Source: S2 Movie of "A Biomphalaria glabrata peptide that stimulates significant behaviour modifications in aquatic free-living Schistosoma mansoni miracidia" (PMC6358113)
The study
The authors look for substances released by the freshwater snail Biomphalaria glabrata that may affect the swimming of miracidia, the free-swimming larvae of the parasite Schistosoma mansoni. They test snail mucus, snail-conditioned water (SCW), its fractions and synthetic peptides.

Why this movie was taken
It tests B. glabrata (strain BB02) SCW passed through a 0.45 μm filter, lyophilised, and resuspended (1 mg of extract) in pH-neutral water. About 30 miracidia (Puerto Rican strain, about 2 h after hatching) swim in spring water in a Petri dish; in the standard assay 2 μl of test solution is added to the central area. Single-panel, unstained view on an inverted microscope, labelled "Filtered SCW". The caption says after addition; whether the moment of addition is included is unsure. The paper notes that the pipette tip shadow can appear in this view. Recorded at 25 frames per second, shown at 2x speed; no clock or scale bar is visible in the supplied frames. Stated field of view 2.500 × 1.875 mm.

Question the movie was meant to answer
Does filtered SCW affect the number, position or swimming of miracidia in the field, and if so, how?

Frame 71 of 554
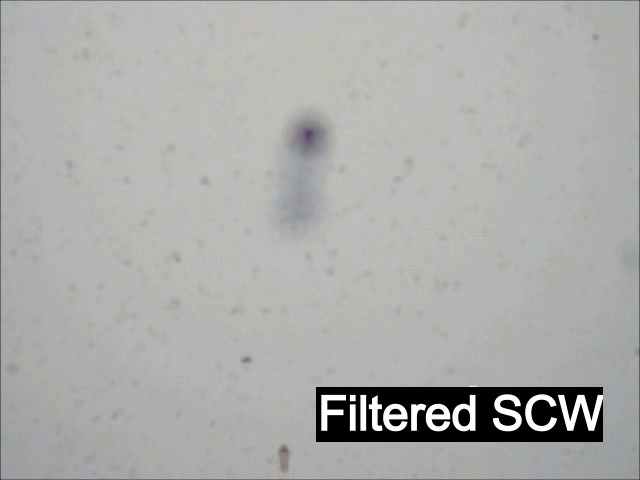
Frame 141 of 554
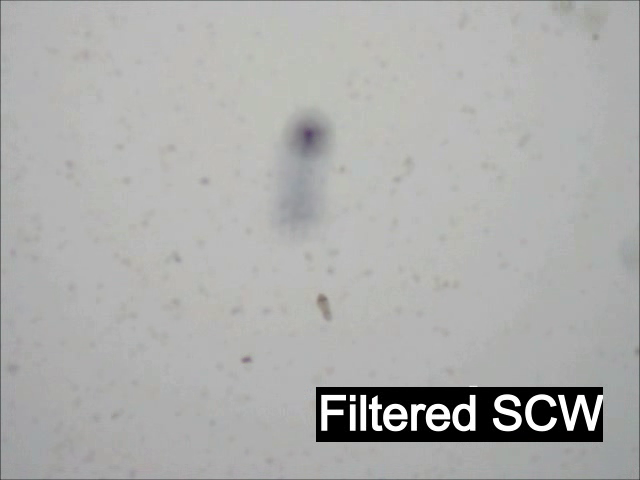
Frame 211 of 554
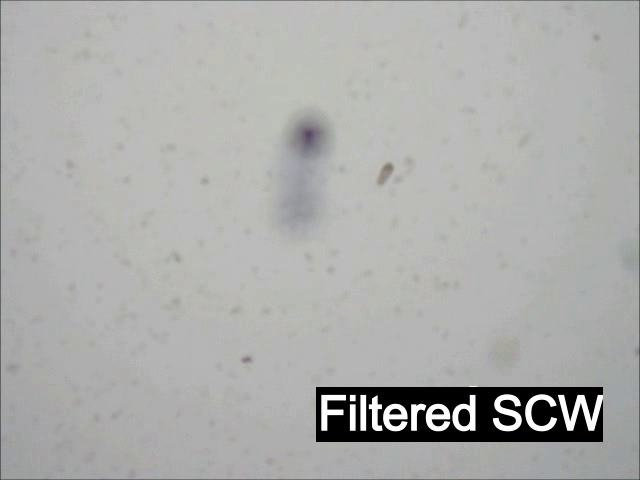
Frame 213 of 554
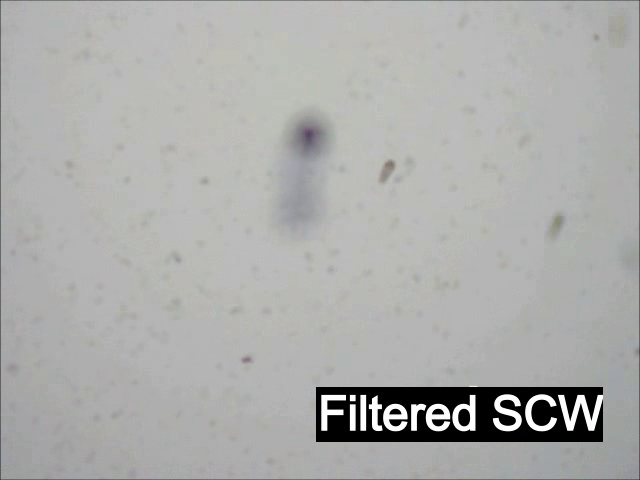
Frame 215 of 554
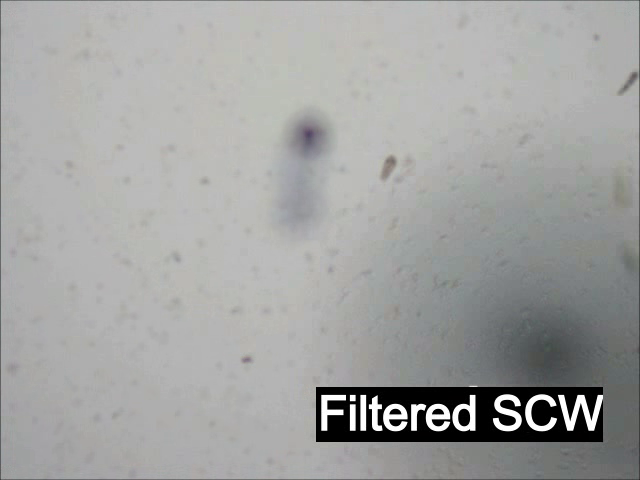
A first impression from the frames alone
After the pipette, larvae occupy the focal layer: a depth shift as well as a rise in number. Seen: most fast larvae in the sampled frames before addition are pale and blurred (frames 32, 48, 142, 211, partly 213), with one clearly sharp at 215. From about frame 253 most are sharp and dark, with only a few blurs (300, 426, 447, 474, 489). The mark on the dish keeps similar blur, so a large refocus is unlikely. Inference: larvae may have moved into one thin layer, at the floor or the surface. A dense solute plume settling there, a depth-directed response, or hydrodynamic trapping at a boundary could each do this. Ciliated swimmers are known to curve more near surfaces, so part of the higher turning and lower projected speed could follow from where the larvae swim, not from a direct effect of snail cues on steering. The notes mention depth mainly as a counting problem, not as a possible response.

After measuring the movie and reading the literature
More larvae in the focused layer after snail water
In one movie, most fast-swimming parasite larvae were out of focus before snail-conditioned water was added and in focus afterwards, but blurred larvae were about as common per frame as before, so larvae built up in one layer and a shift of the whole group in depth was not shown.

The cause of this effect is untested: no water-only movie is supplied and depth was never measured. What can be seen is as follows.

The first reader noticed that fast miracidia look blurred before the pipette and sharp afterwards. That holds. About 12 fast crossings occur before the addition, and 2 of them were scored sharp at any point (3 with one judged by eye). Afterwards 275 of 321 track fragments were sharp, although one larva can give several fragments. The pen mark and 7 of 10 persistent spots kept their sharpness, but 3 of 10 sharpened by 28-39% and the finest specks narrowed, so a small refocus is possible. The clean sharp larvae before scored as sharp as later ones.

'Depth shift' claims too much. Blurred larvae were about as common per frame after as before (0.16 and 0.17). Those in the focused layer rose from 0.04 to 2.0 and then 3.9 per frame. One slow larva weakens even this: it sat sharp in the layer for 155 frames before the addition, and counting it makes 75% of early observations sharp. The contrast is therefore limited to fast swimmers.

Before the addition, larvae changed focus during 4 of about 12 crossings, so they already move through depth. Afterwards 6 of 61 longer tracks spanned both states. The simplest inference is that larvae wander into the layer holding the extract and stay. I favour the floor, since debris rests there before and slows again afterwards, but the surface is not excluded.

The P12 movie counts against a general one-layer rule: blurred larvae rose from 0.03 to 7.7 per frame along with sharp ones, at two focus levels. HPLC-fraction larvae were all in focus but lack a period before. Control-snail movies could not be scored reliably. No movie of five repeats the finding cleanly.

The suggestion that the layer itself causes turning gained no support: sharp and blurred later tracks had similar speed and turning, with only 8 blurred tracks.

The paper scores two-dimensional speed, turning, tortuosity and number; I found no mention of depth in the passages and Figs 2, 3 and 5. The S1 Fig image could not be shown. Two related papers, opened by keyword, held no depth result; PMC12704881 was not opened. What remains is a modest depth detail of an accumulation already reported.

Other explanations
1. Depth-directed response or hydrodynamic trapping at a boundary: about 17%. For: most later fragments are sharp; blurred larvae fall to 0.03-0.07 per frame in 321-447. Against: no overall loss of blurred larvae; they return to 0.20-0.56 per frame in 456-554; P12 gathers many blurred larvae.
2. Stirring or the drop itself, not the extract: about 15%. For: specks are rearranged and the slow larva disappears between frames 225 and 226; no water-only movie to test it. Against: numbers keep growing hundreds of frames later, and the paper states its inactive-peptide additions did not change aggregation or tortuosity.
3. Sampling: about 10%. About 12 crossings before; retained sharp larvae are counted repeatedly; the slow sharp larva weakens the contrast.
4. Small refocus: about 8%. For: 3 of 10 spots and the finest specks sharpen. Against: the mark and 7 of 10 spots do not; clean sharp larvae before score the same g.
Whether turning follows from the layer: cannot tell. Fast larvae before with a usable track: one sharp-then-blurred (54 px/frame, path/net 1.1); after, sharp median 38 px/frame (IQR 20-54, n=90 tracks), blurred 43 (n=8) with similar turning, 24 and 29 degrees per frame. This gives no support to a layer effect on turning.

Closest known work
Nearest paper opened: PMC6358113 (source). Same: same assay, accumulation, slower and more tortuous 2D swimming. New here: the rise is at one focal level while blurred traffic stays level, in one movie. PMC9589101 (opened by keyword): snail-water attractants; no passage on larval depth found. PMC12393456 (opened by keyword): miracidia behaviour; depth terms found only in harvesting larvae at the surface. NOT opened: PMC12704881, quantitative miracidial ethology with a conserved snail peptide, the likeliest place for an overlapping result; PMC7369018. Novelty is therefore not settled.

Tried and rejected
Whole-segment median background after addition detected drifting specks (about 30 blobs/frame); replaced by a local median and size cut. Patch phase correlation gave false jumps of 7-13 px/frame in some windows; those values were dropped. The mark gradient in a check falls after the stage move because the fixed crop no longer holds the mark; not used for focus. Sharp-versus-blurred turning test underpowered. First cross-movie script returned nothing, rerun with block medians. Control-movie scores after addition not accepted as larvae. PMC12704881 not opened before the call budget ran down.

